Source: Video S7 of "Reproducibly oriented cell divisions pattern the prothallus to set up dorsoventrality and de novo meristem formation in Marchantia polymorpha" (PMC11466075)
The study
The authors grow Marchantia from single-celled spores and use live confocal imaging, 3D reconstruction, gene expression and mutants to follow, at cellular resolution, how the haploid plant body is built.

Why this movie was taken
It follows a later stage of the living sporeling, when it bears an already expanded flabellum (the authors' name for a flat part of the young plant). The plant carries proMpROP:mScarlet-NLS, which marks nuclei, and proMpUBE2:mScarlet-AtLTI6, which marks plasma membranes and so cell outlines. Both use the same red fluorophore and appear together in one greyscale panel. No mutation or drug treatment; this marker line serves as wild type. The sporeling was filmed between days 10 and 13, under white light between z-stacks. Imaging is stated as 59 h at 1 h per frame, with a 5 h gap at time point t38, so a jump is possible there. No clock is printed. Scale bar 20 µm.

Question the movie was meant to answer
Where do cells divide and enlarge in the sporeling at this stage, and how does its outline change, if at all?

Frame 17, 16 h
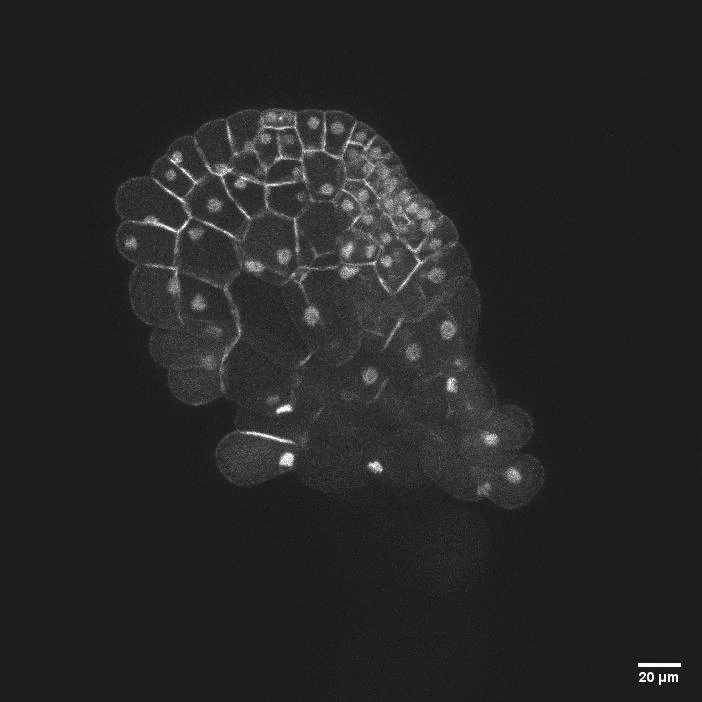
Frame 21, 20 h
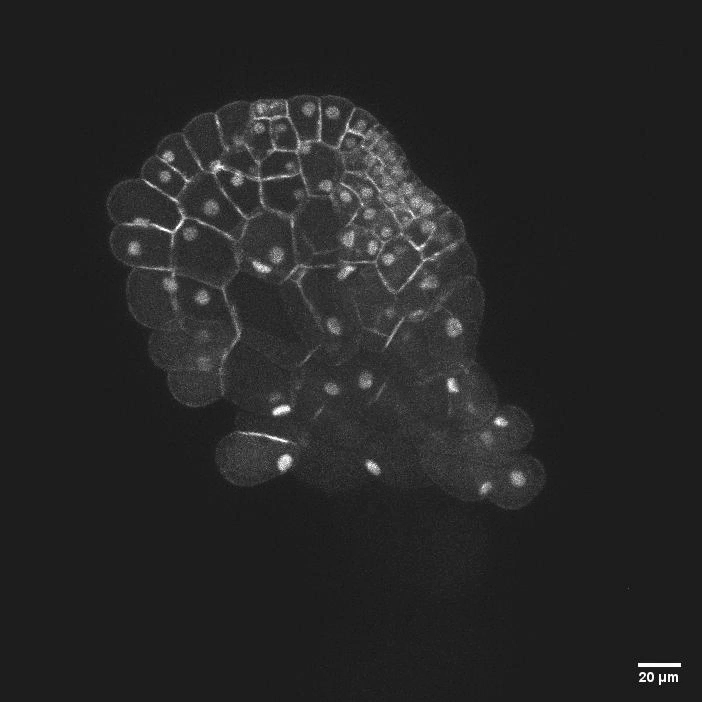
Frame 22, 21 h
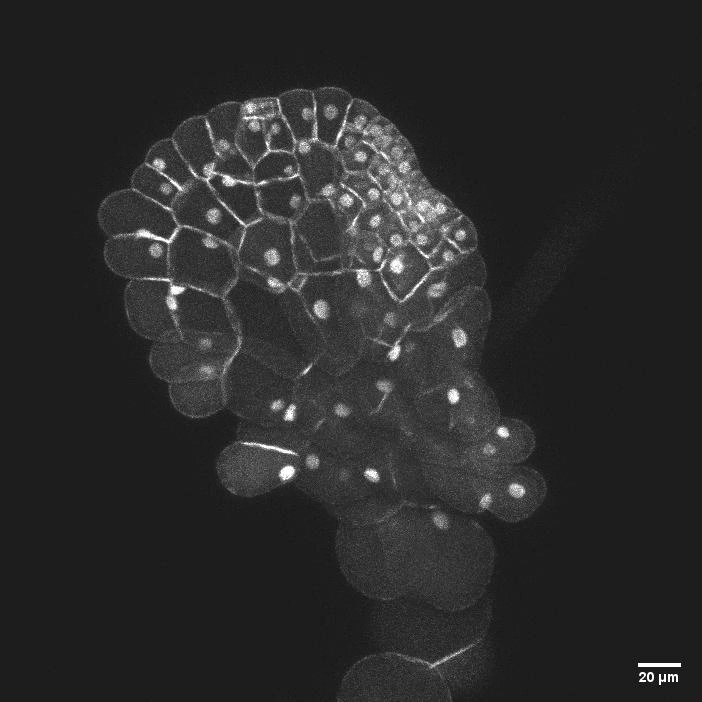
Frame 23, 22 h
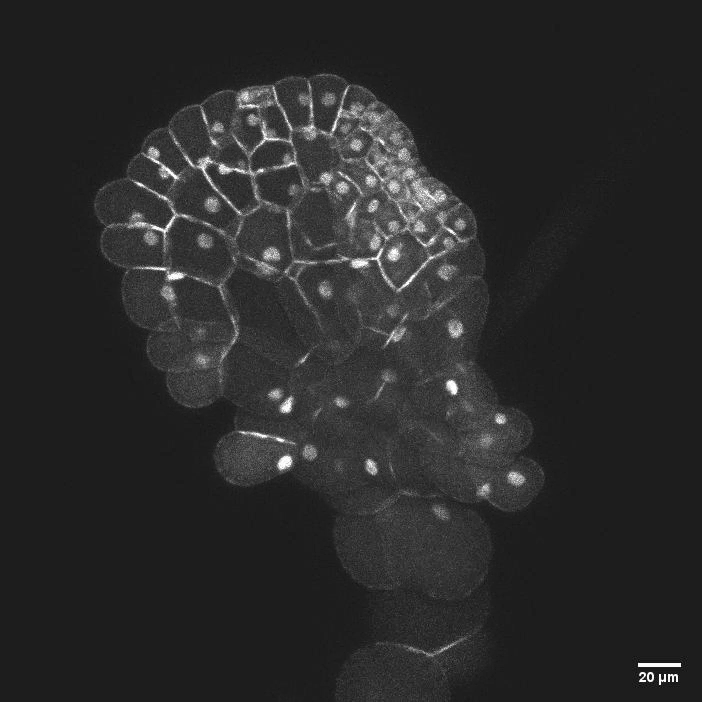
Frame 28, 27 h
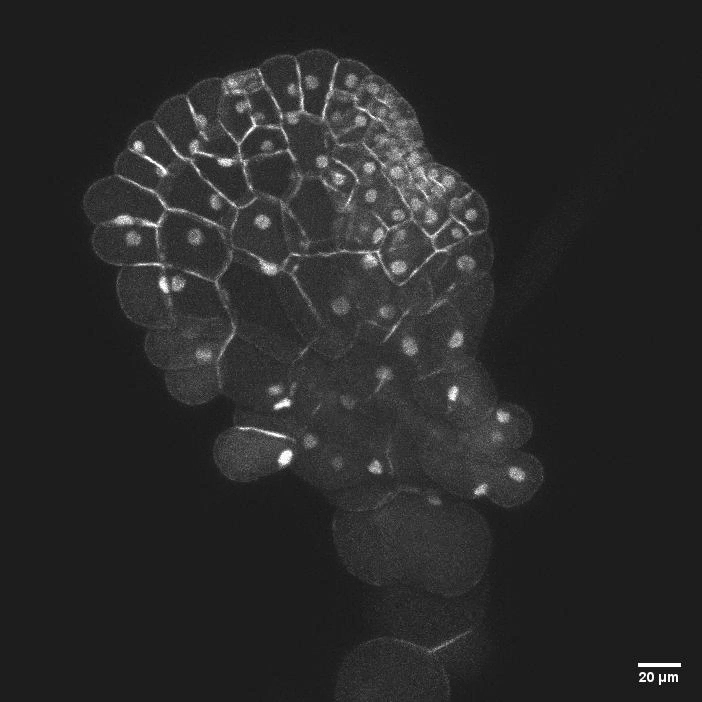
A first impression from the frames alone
One off-axis notch forms while its floor keeps advancing, turning the main growth direction sideways. Seen: the convex shoulder becomes a shallow concavity (16-20 h), a notch (27 h) and a cleft approaching a right angle (48-59 h). The cleft lies on one side of the base-to-tip axis. The first strong extension is at the top rim; later the margin distal to the notch and the lobe push sideways most. Small cells persist at the floor, no gap or dying cell appears, and the floor itself moves. Known: liverwort meristems sit in notches, and modelling of older Marchantia thalli needs local growth suppression at the apex. Inference: the notch arises because dividing cells lag behind expanding descendants, and the original tip becomes a lateral flank as the plant takes a new axis. What places it on one shoulder is not explained by the movie.

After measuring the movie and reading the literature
A liverwort's first notch forms and keeps advancing
In one young liverwort, the stretch of edge with the smallest cells goes from bulging to notched as its sides mostly enlarge faster than its centre, while the notch keeps moving outward with only a slight change of direction; the source paper already reports the notch and this explanation.

Everything measured here comes from one plant in projection. No 3D growth map, ablation or second notch-forming film was available, so cause is untested.

The young plant begins as a fan with a convex rim. Its right shoulder already carries a band of small, crowded cells in the first frame. That shoulder stays convex for about ten hours, becomes measurably concave by frames 15-21, and deepens to about 15 µm with an opening near 107 degrees. The recording changes abruptly at frame 22, but the concavity starts earlier and continues smoothly.

The floor does not stop. Corrected for base drift it travels about 57 µm between frames 9 and 59, keeps small cells, and shows no gap or dead cell. Its projected area grows 1.5-2.2-fold in each of three windows of about 20 frames. The flank nearer the base grows more in all 9 comparisons (3 windows by 3 flow settings). The far flank grows more in 7 of 9, but the last window is a tie and one earlier setting reverses. So the centre usually lags its neighbours, most clearly while the notch is starting, yet outgrows tissue more than 60 µm away. This agrees with differential growth but does not prove it. Side views in the paper show curved, thickened notches, so tilt may exaggerate the angle.

The headline that growth turns sideways is mostly not supported. The outward direction at the notch drifts from about 46-48 to 55 degrees right of image-up; a tracked point gives 47 to 59, or 65 with the shortest measuring arm. The floor's heading scatters without trend. The first tip does move up and left and becomes a flank, as a spreading fan would also produce. 'Off-axis' depends on the reference: the notch is away from the first tip but within about 10 degrees of image-up from the stalk junction. What chose the shoulder precedes the film; light direction in it is unknown.

The paper states the main result: local division, faster expansion on both sides, flattening, indentation and notch, in six filmed sporelings, and Figure 3A shows this plant with the notch on one side. Growth suppression at the apex was modelled for older thalli, and a one-sided notch is known in Ceratopteris. None of the four other movies opened reaches this stage. What remains is a set of numbers for one plant.

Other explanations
1. Tilt or folding of the plate makes an apparent cleft (about 0.10 as main cause). For: figures 3E' and 5H show notched plants V-shaped and thickened in side view, so projection can exaggerate the angle. Against: smooth deepening, only about 10 deg change of normal, and 3D-reconstructed plants have notches in top view. Not excluded without the z-stacks.
2. Artefact of the z-range/brightness change or the time gap (<0.02). Against: concavity begins by frames 15-21 and progresses after.
3. Growth arrest or cell death at the floor (<0.03). Against: floor advances 57 µm and grows 1.5-2.2-fold in area per window; no dying cell seen.
4. Real reorientation of the growth axis (about 0.10). For: normal drifts about 10 deg, up to 18 by the shortest arm at a material point, and the former tip becomes a flank. Against: floor heading shows no trend; fan-like spread gives the same tip displacement; plant rotation uncorrected.
5. Position set by light: sporelings are reared to develop towards one light source, but light direction in this film is unknown. Untestable.

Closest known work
Nearest: PMC11466075 (source, opened): same plant, same event, same differential-growth explanation. Left as new: only numbers for one plant (depth, angle, floor travel, small drift of direction).
PMC5226888 (opened, Solly 2017): gemma-grown Marchantia; model needs growth suppression at the apex or notches evert. Same principle; existing notches, not a first notch in a sporeling.
PMC9249879 (opened): fern Ceratopteris; division concentrates on one side, giving a one-sided notch with two wings. Same geometry; different lineage; no central low-division zone.
PMC10095955 (opened): fern Sphenomeris; apical cell packet linked to notch formation. Differs in having a persistent apical cell from early on.
PMC13320805 (opened in part): ablated gemma notches reorient; not first-notch formation.

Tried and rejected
First notch detector jumped to a lower concavity (frames 9, 22, 48-59); restricted in a check. Nuclear blob counts were noisy with no trend, so no division rate is claimed. Flabellum long axis went from 69 to 89 (skimage orientation), which could favour a turn, but the shape is nearly round (eccentricity 0.42-0.69) and clipped at the top late, so it was set aside. My earlier statement that the normal was constant within 8 deg was narrowed after a check. A check failed on a library argument. Flow away from the shoulder is noisy (IQR about 0.7-1.5). mmc4, mmc6 and mmc9 show stages too early to test a notch. Searches: checks.

